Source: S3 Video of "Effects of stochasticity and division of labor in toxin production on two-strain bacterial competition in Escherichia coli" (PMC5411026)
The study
The authors spot mixtures of two E. coli strains on agar and follow each spot from nearly single cells to a mature colony, combining this with lattice simulations. Strain C can make the toxin ColicinE2; a C cell that makes it lyses to release it. Strain S is sensitive to the toxin.

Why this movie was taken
It is one example time-lapse of a C and S competition. The droplet (2.5 nl) holds about 150 cells within a circle about 450 µm wide, mixed at about 1 C to 100 S. S carries the red protein mCherry (shown magenta), expressed continuously. C carries YFP (shown green) under the ColicinE2 promoter, so it reports toxin expression and non-producing C cells may not be green. Colours overlie bright field. The agar may contain mitomycin C, which induces toxin production; the dose for this file is not stated. Stereomicroscope at 37°C; four zoom levels were used during each run, so magnification may jump. Single panel; printed clock 0 to 2910 min; no scale bar.

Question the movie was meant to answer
How do the areas occupied by the two strains change as the colony develops over about 48 h?

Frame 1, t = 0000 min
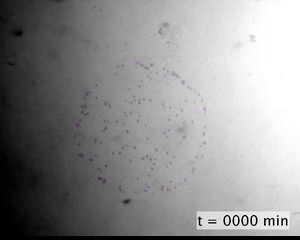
Two E. coli strains have just been seeded together on agar, where each founder can divide into a clonal patch until patches collide and compete for space and nutrients. C cells carry the genes for ColicinE2, known from other work to be a DNA-cutting toxin controlled by the SOS DNA-damage response, which mitomycin C triggers. A producing C cell lyses to release it, so a few cells die while their immune siblings benefit; the toxin diffuses and kills S cells that take it up. The experiment asks whether this costly division of labour lets a rare C lineage gain area against S, and how far chance decides it.

At time zero the founders are still separate specks with bare agar between them, so the strains hold no real territory. Many are crowded along the spot's rim, probably carried there as the droplet dried; these are best placed to expand outward. mCherry marks many specks as S, while the fainter ones are probably mostly S too, since 1:100 predicts only one or two C founders among about 150. No YFP is evident, so toxin expression is not detectable yet, and silent C cells cannot be located. Doublets may be recent divisions or neighbours that landed together.

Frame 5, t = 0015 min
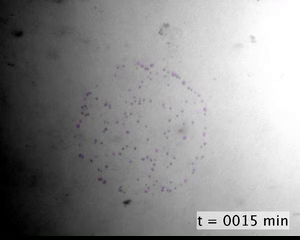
The founders have not visibly grown or divided in these 15 min: each S speck, at the rim and inside, keeps its size and its place relative to its neighbours, and the gaps between them stay open. They are probably in lag, rebuilding ribosomes and metabolism after transfer to fresh agar; even at full speed, E. coli at 37°C typically needs about 20 min or more per doubling, and one division could escape this resolution.

The fixed arrangement also shows that the cells are not swimming or being carried about on the agar, so each lineage will probably start expanding from where it landed. mCherry shows no change beyond flicker, and YFP is still undetectable. That does not rule out early SOS induction in C, because YFP must be made and mature before it shows. No S cells are visibly lost, so competition has no detectable effect yet.

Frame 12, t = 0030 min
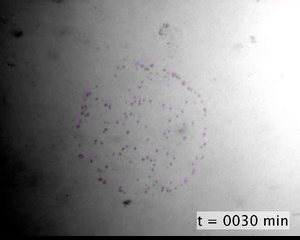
The founders are probably just starting to grow at 30 min, though the change is close to the limit of what can be resolved. Every S speck I can follow, on the rim and inside, keeps its place, and none has clearly split, but averaged over the population the specks are about 10% darker than at the start, slightly more than immobile debris on the agar has changed. Taking the spot as about 450 µm wide, each blurred speck spans about 10 µm, far more than a single E. coli cell. A cell could therefore elongate, or divide once or twice, inside its speck without visibly widening it.

A few S specks, such as a cluster at the lower rim, look slightly richer in mCherry, but the population as a whole shows no clear gain yet. Focus or noise could explain the few.

YFP remains undetectable, so no C lineage has visibly committed to toxin production. No S speck disappears, and with open agar between most founders, neither crowding nor killing is visibly shaping the spot.

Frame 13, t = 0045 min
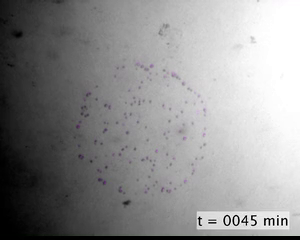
The founders are now measurably growing at 45 min, although slowly and without moving. The specks on the rim and inside keep their places and spacing, and by eye none has split, but averaged over the population they are about 20% darker and broader than at the start, while immobile debris on the agar is unchanged. Most founders share the gain. Elongation or a first division or two, hidden inside a blurred speck about 10 µm wide, would explain it.

mCherry has also risen, by roughly a third on average over the founders. Growing S cells accumulate this continuously made protein, so this fits renewed protein synthesis, though maturation of protein inherited from the preculture could add to it. The gain differs between specks, as expected if founders restart at different times.

YFP remains undetectable and no S speck clearly disappears, so there is no visible sign of toxin expression or killing. If mitomycin C is present, SOS-induced division arrest could let cells lengthen before they divide, which these specks cannot distinguish from division.

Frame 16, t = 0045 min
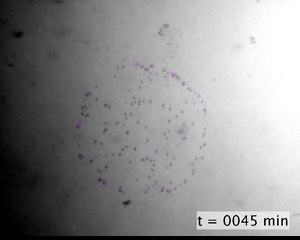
The colony has not advanced biologically: the clock still reads 45 min, so this is probably the same time point held on screen. Every S founder, on the rim and inside, keeps its place and width, and YFP is still undetectable. The lack of change therefore says nothing about whether SOS induction has begun in a silent C cell, or how fast either strain grows.

The repeat does help in judging mCherry. Individual S specks, for instance along the upper rim, still vary slightly in signal with no time for synthesis, and the population average shifts by about 5%, so differences that small can come from video processing alone. A change in one speck should therefore not be read as synthesis. The average rise since the start is several times larger than this, so renewed growth of the S population as a whole still stands.

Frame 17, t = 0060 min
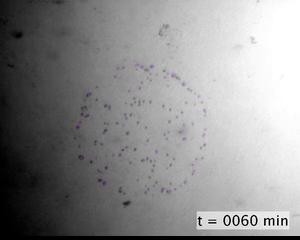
The founders keep growing in place at 60 min. S specks at the rim and inside hold their spacing, as the whole field shifts very slightly together, and widening is hardly visible speck by speck, but averaged over the population they are now about 30% darker and broader than at the start, with most founders contributing and immobile debris unchanged. A slow exit from lag with a first division or two would fit. Eight packed cells span only about 5-6 µm, less than one of these blurred specks, so the number of divisions cannot be read.

mCherry has risen by roughly half across the S population since the start, consistent with growing cells making the continuously expressed protein. The same few specks, mostly on the rim, stay richest from one time point to the next. That difference between founders is probably real, reflecting mCherry inherited from the preculture or several cells that landed together. Fainter specks still cannot be assigned to C.

YFP remains undetectable and no S speck is clearly lost, so toxin production and killing are not yet visible.

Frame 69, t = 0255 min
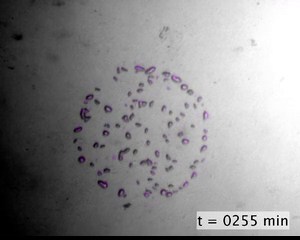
The founders are growing into clonal microcolonies. The slow gain of the first hour continues without a break and becomes obvious to the eye at about 120-150 min, when it also quickens, so typical patches are now about 20 µm across and the largest reach 30-40 µm. If they are still roughly one cell thick, that means perhaps six to eight doublings, a slow average that includes the sluggish start. The patches stay where their founders landed, as expected when daughters push outward without swimming.

Close neighbours now touch: two pairs, one inside and one on the lower-left rim, have fused into single patches, and the left-rim cluster has become a crescent. Such merging can explain the fewer separate spots without any killing.

Growth is uneven. Several mCherry-rich rim specks became large patches, supporting the idea that they began with several cells, while a few faint mCherry specks barely grew and may be late or damaged S cells. Many dense patches show weak mCherry, too many to all be C at 1:100.

YFP remains undetectable, so C-S fighting is not yet visible.

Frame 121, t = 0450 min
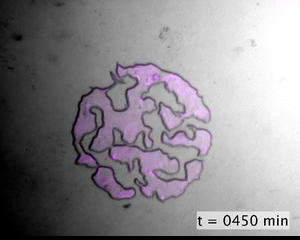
The S microcolonies are growing into one another, so the population has passed from separate founder patches to broad connected sheets, with mCherry throughout. Spreading accelerated: coverage rose modestly until about 345 min, then roughly doubled between 405 and 450 min, as expected when most cells are still dividing and bridges close the gaps. Individual S lineages can no longer be told apart, since all share one marker.

The outer edge has hardly advanced, while patches spread along the rim and inward. This corrects my first note: rim founders have not yet gained much outward territory. A moist film left inside the droplet footprint, or drag on drier agar outside, probably confines them.

Weak-mCherry patches have become visibly labelled as they widened, supporting their assignment to S. The remaining gaps look like bare agar left from incomplete merging, not killing zones, since no S front retreats. YFP remains undetectable; a small silent C patch could still be hidden.

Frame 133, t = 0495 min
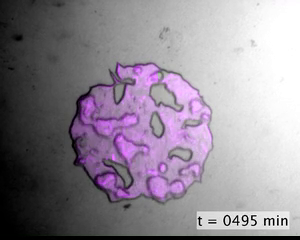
The S sheets have fused into one nearly continuous population, and growth is now turning upward. Between 450 and 480 min most channels closed or pinched into isolated holes; over the next 15 min the larger holes shrank little. Meanwhile, sharply bordered islands richer in mCherry appeared, at first mainly near the rim, then inside, and widened and joined by 495 min. These are probably second cell layers, since stacked S cells would give a stepwise increase. In other E. coli colonies, dividing cells compressed by neighbours and held by adhesion to agar buckle out of the monolayer, so some biomass here may be going into height rather than hole closure.

YFP is now faintly detectable in a small patch, about 20 µm across, at the upper rim. This is the first visible C lineage and reports ColicinE2 promoter activity in at least some of its cells. Toxin release cannot be inferred yet: neighbouring S cells show no clear retreat, and lysis is not resolved.

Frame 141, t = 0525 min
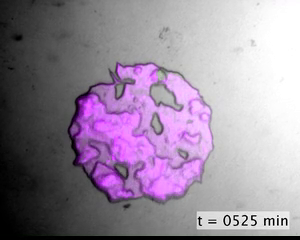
The S population is now building mainly upward. Over 30 min, the second-layer islands spread and joined into broad sheets across the left and lower colony, roughly doubling their coverage, while the outer edge hardly moved. Division within the upper layer, plus cells squeezed up from below, probably drives this. By 525 min, sharper mCherry-rich islands lie within those sheets, probably the start of a third layer.

Hole filling continues too: the right-hand holes nearly close and the lower-left one shrinks to a remnant. My suggestion that growth was going into height rather than hole closure was therefore too general.

The C patch at the upper rim widens to about 25-30 µm and its YFP strengthens, consistent with continued ColicinE2 promoter activity. The large hole beside it barely shrinks and nearby S stays mostly thin. Toxin could slow S there, but another thin region lies farther away, and no S front retreats, so local mechanics or uneven seeding remain equally plausible.

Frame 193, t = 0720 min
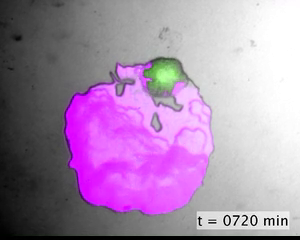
S is now split into an arrested side near C and a growing side far from it, most likely because ColicinE2 is diffusing from the C patch. Far S closes its last holes by about 585 min, thickens and pushes the left and lower edges outward. Nearer S stays thin, its rim barely moves, and its hole margins freeze except where C advances. Farther S layers on the right keep widening until about 615 min, then slow, suggesting that inhibition spreads outward. Poisoned S cells need not lyse, so this persistent mCherry does not prove viability.

C expands to about 120 µm, bulging past the old rim and partly filling the adjacent hole. Its growth argues against local nutrient or moisture shortage, so toxin now outweighs the mechanics and seeding explanations I ranked equally. YFP is strongest centrally, through thickness, promoter activity or both; the dim margin probably contains dividing, non-producing C cells. Individual lysis remains unresolved.

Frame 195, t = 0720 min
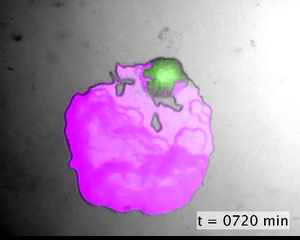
The clock still reads 720 min, so this is most likely the same time point held on screen. Neither strain gains ground: C keeps its patch at the upper rim, the S margins and layer edges are unchanged, and the remaining holes keep their shape. This stillness cannot count as further evidence that ColicinE2 has arrested S, because far S, which was growing until now, is just as still.

The held view does show that the S fringe touching C is not the palest part of the inhibited zone: small wedges on both flanks of C are richer in mCherry than the thin sheet beyond. C's expansion may have squeezed and piled up S there, or damaged S cells may have kept making mCherry without dividing. Signal strength near C therefore does not simply track distance from the toxin source, and it cannot show whether those S cells are alive.

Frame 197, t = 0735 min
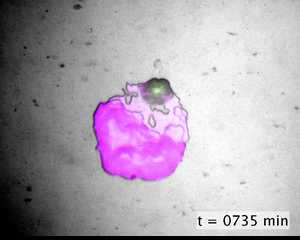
Neither strain clearly gains or loses ground in these 15 min. The colony looks about a third smaller only because the magnification dropped. Once rescaled, C, the S edge and the boundary between thick and thin S keep nearly the same proportions, and the holes in nearer S keep their shapes. This is consistent with S there still being arrested, but so short an interval cannot show that far S has stopped too, since a few micrometres of edge growth would be lost at this zoom.

YFP now appears dimmer and restricted to the centre of C. Because this coincides with the zoom change, it is probably a detection effect rather than promoter shutdown or mass lysis of producers, and the C patch itself has not shrunk. The steeper mCherry contrast between thick and thin S likewise cannot be read as fresh killing. C still reaches open agar at the rim, so its non-producing cells probably have room to expand outward.

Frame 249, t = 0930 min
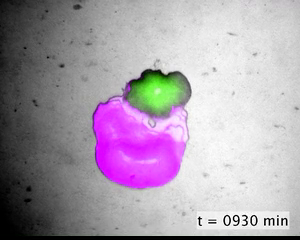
C is now taking territory quickly while most of S holds still, as expected if ColicinE2 keeps disabling nearby S while immune C siblings divide. C's footprint grows roughly fourfold, to about 330 µm along the rim and 250 µm deep. It spreads onto open agar in rounded lobes, and also inward, where it covers the nearest hole by about 825 min, then the hole by its left flank, and reaches the tip of the teardrop-shaped one. The rest of the thin S sheet keeps its outlines, so C probably overruns it rather than pushing it bodily, although the mCherry-rich flank wedges suggest local squeezing.

S expands clearly only at the far, lower edge, by about 40 µm until roughly 915 min, and becomes a smoother mound. Its upper-left edge has stalled although S is thick there, so inhibition may have reached it.

YFP rises steadily at constant zoom, arguing against promoter shutdown at 735 min. The dim outer margin still fits non-producers leading expansion, though it may also be thinner or younger.

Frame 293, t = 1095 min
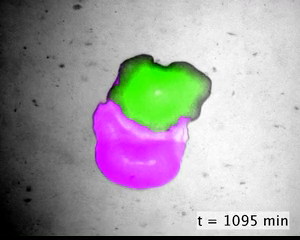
C is now the only strain clearly expanding, as expected if ColicinE2 has spread through S while immune, non-lysing C cells keep dividing. C's footprint grows about 2.5-fold, reaching about 530 µm along the rim and 390 µm deep. S gains no outer edge: even its far, lower front, which was still advancing before 930 min, stays put. Toxin reaching that far is the likely reason. Nutrient depletion beneath thick S could add to it, but in companion runs of this study where S survives, its free edge keeps advancing at this age and at larger size, so starvation alone is a weaker explanation.

C also pushes S, so my earlier "overruns rather than pushes" was too simple. An mCherry-bearing sliver on C's outer flank is carried outward with it, and a denser-looking S band builds along the inner front and travels with it as the thin S strip narrows. The overlay is close to saturation there, so the band may mark thickness rather than extra mCherry per cell. C covers the remaining nearby hole by 975 min, but its inward advance slows after about 1035 min, probably against thicker, compacted S, while its lobes keep spreading over open agar.

YFP brightens and follows the front outward, so the formerly dim margin now reports promoter activity, thicker growth or both. A fresh dim rim persists mainly beside open agar.

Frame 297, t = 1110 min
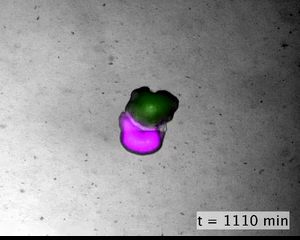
Neither strain measurably changes territory in these 15 min. The colony spans half its former size in the frame only because magnification dropped. After rescaling, the C lobes, the notch between them, the C-S front and the rounded far S edge keep nearly the same proportions. At its recent rate C would have widened by only about 3%, so this does not show that C has stopped, and S still looks arrested.

YFP dims across C at once, as at the 735-min zoom change, so this is probably detection rather than promoter shutdown or mass lysis. With less saturation, YFP peaks near C's centre and fades toward its margin, fitting thicker or more strongly expressing cells inside and a weakly expressing edge.

mCherry is concentrated in thick far S and weak in the pale, translucent strip beside C. The denser S band along the inner front is too narrow to resolve well at this zoom, so its faintness here is not evidence that it has gone. Weak mCherry in the strip fits thin, early-arrested S, but does not prove lysis.

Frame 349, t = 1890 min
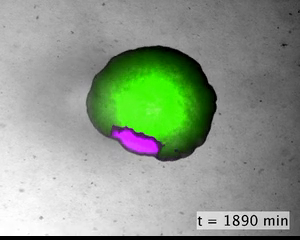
C now dominates the colony because its immune, non-lysing cells keep dividing while S remains arrested, most likely by ColicinE2. At constant magnification, C widens from about 570 to 1,360 µm, roughly a sevenfold gain in area. Its outer front advances steadily at about 30 µm/h, and lobes merge into a rounded edge. Such linear spread is expected when growth is limited to a nutrient-fed marginal band.

S loses about a third of its footprint. Its far edge barely moves as C covers the pale S strip by about 1350 min, carrying the inner front about 100 µm into S by about 1410 min. Against thick S the front then nearly stops, and C gains mainly by wrapping S's flanks. The left S wedge is pushed outward, but the fixed far edge suggests that overgrowth, compaction or lysis removes the rest.

YFP intensifies centrally while the leading rim stays dim. Thickness and accumulated YFP contribute; starvation may also raise toxin expression there, since in liquid cultures of another ColicinE2 producer more cells switch the promoter on in stationary phase (PMC4161892). The remaining mCherry does not show that S is viable.

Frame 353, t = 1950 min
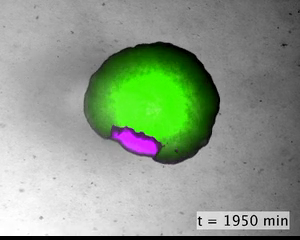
C keeps expanding only along its outer margin, as expected if cells there get fresh nutrients from open agar while the interior is starved. C widens from about 1,360 to 1,425 µm, and its free edge advances 30-40 µm in the hour, close to the earlier rate. Shallow indentations along the rim fill in. A small dark speck inside C near the lower margin, perhaps an S remnant, stays put while the edge beyond it advances, so growth is probably confined to the band outside it rather than pushing the interior outward.

The inner C-S front still holds its place, including its scalloped outline, facing thick S. S gains nothing, and C only trims its lower flank by growing around it. Starved C facing thick, arrested S probably has little force to displace it.

The strong-YFP core widens about as much as the colony, leaving a dim rim of constant width: older cells behind the front probably accumulate YFP or thicken.

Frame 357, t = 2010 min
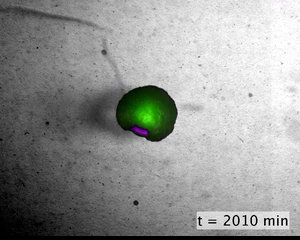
C probably keeps growing around an arrested S remnant. Magnification dropped sharply, so the colony's smaller size in the frame is not shrinkage. Specks on the agar shrink to about 0.44 of their former spacing, and with that scale C is about 2-4% wider than an hour ago, roughly 1,450 µm. This is what its usual edge advance predicts, but it is close to the uncertainty of the rescaling. Relative shape agrees: S now spans about a third of the colony's width, down from about 38%, and the lower C lobe projects slightly farther beyond the S edge. That fits continued C growth at the free margin and trimming of S from its flanks, although faint S edges lost at this zoom could account for part of it. Nothing suggests that S has resumed growth.

YFP and mCherry dim together, so this is probably detection rather than promoter shutdown or death. The less saturated view shows YFP falling smoothly from centre to rim; the sharply bounded "strong-YFP core" of my last note was therefore partly saturation. Older central C cells are probably thicker, express more toxin-promoter reporter, or both.

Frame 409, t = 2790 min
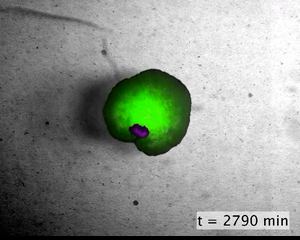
C has nearly sealed S inside the colony, mainly by growing around it. Its immune dividing cells keep using open agar, while S is probably still held by ColicinE2 and starvation. At constant magnification C widens about 1.45-fold, from about 1,450 to 2,125 µm, and the colony's area more than doubles, with a nearly linear advance. Its edge moves roughly 25 µm/h, slightly slower than before 1950 min, so marginal nutrients are still sustaining growth.

The mCherry patch keeps its place while the C lobes below it converge from an open notch to a narrow seam. Its length shrinks by only about 13%, so S's falling share of the width is mostly dilution by C's growth, and "trimming" in my last note was overstated. S becomes ragged and rounder, with its peak mCherry falling by about a fifth, which could mean slow cell loss, partial overgrowth, protein decay or bleaching.

YFP intensifies and spreads outward behind a dimmer rim, fitting reporter accumulation, thickening or toxin-promoter activity in starved C cells.

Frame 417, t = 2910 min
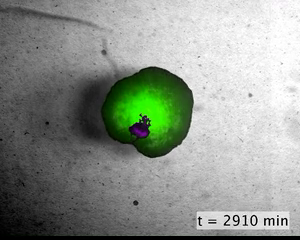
C ends the run with nearly the whole colony because its margin is still growing while S stays confined. C's free edge moves out by about 50 µm in two hours, matching the roughly 25 µm/h of the preceding hours, so nutrients at the rim have not run out. The lobes below S now meet along a fine seam, almost enclosing it. YFP keeps its strong centre and dim rim.

The main mCherry patch barely changes. A lacy spray of mCherry appears on its inner side only at 2910 min, reaching about 200 µm into C. Growth or resistant S mutants could hardly cover that in an hour, so weak mCherry probably crossed the overlay's detection cutoff, perhaps from S buried under C. The ragged outline I read as possible cell loss may likewise be partly a cutoff effect.

Starting near 1:100, C now leaves S only about 3-4% of the area, as expected if early ColicinE2 release halted S and its immune siblings took the open agar.

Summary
ColicinE2 lets rare C cells sacrifice themselves: producers lyse and release toxin, while immune, non-lysing siblings divide into the space S cannot use. S first grew unopposed. Its founders gained slowly from the first hour, obvious to the eye by about 120-150 min, merged into sheets by 450 min and began layering by 495 min, when YFP revealed one small C patch at the rim. By 720 min, S near that patch was thin and stalled while far S still thickened and advanced, the pattern expected of diffusing toxin. S's far edge stopped at about 915 min. C spread over open agar and into S, reaching about 530 µm across at 1095 min and 1,360 µm at 1890 min. Its free edge moved at roughly 30 µm/h, later about 25 µm/h, so marginal nutrients probably sustained it. By 2910 min C nearly enclosed a small S remnant. Toxin is the best explanation, but neither toxin nor individual lysis was seen.

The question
For this one colony, the movie answers clearly in direction and partly in amount. S held almost all visible territory at 495 min, and C only about 6% at 720 min. The two were about equal at 1095-1110 min. C held roughly 90% or more by 1890 min, and mCherry marked only 3-4% at 2910 min. The 720, 1110 and 2910 min frames show this reversal best. C won mostly by gaining new agar, and also by covering S, whose visible footprint fell by about a third between 1110 and 1890 min and by about half from its peak near 840 min. C did not win by speed: S fronts in companion runs where S survives advance faster (about 45-90 µm/h), though their inducer dose may differ. Silent C cells, buried S, display cutoffs and zoom changes limit exact areas. One run cannot show how often C wins, and it lacks a toxin-free control.

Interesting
1. S stopped growing near C first and farther away later (about 525-915 min). An inhibition front probably crossed the colony. I am fairly confident of the sequence, less of the cause. Starvation could help halt far S, but in companion runs S keeps spreading at the same age and larger size. Colicin-null C, immune S and an SOS reporter in S would test it.

2. C's advancing rim stayed YFP-dim while the interior brightened. Growth and toxin expression may be separated in space, with starved inner cells producing most; in liquid cultures more cells switch on this promoter in stationary phase (PMC4161892). The pattern is clear, but thickness and reporter accumulation could create it. Confocal sections with a constitutive C marker, plus live-dead staining, would separate these.

3. S lost about half its peak visible footprint while its far edge stayed fixed, and C's front nearly stopped against thick S after about 1410 min. A remnant kept mCherry to the end, with a lacy spray appearing inward at 2910 min. Some S may be buried, intact but dead, or surviving. I am unsure which. Sectioning, and sampling the remnant for viable and colicin-resistant S, would tell.

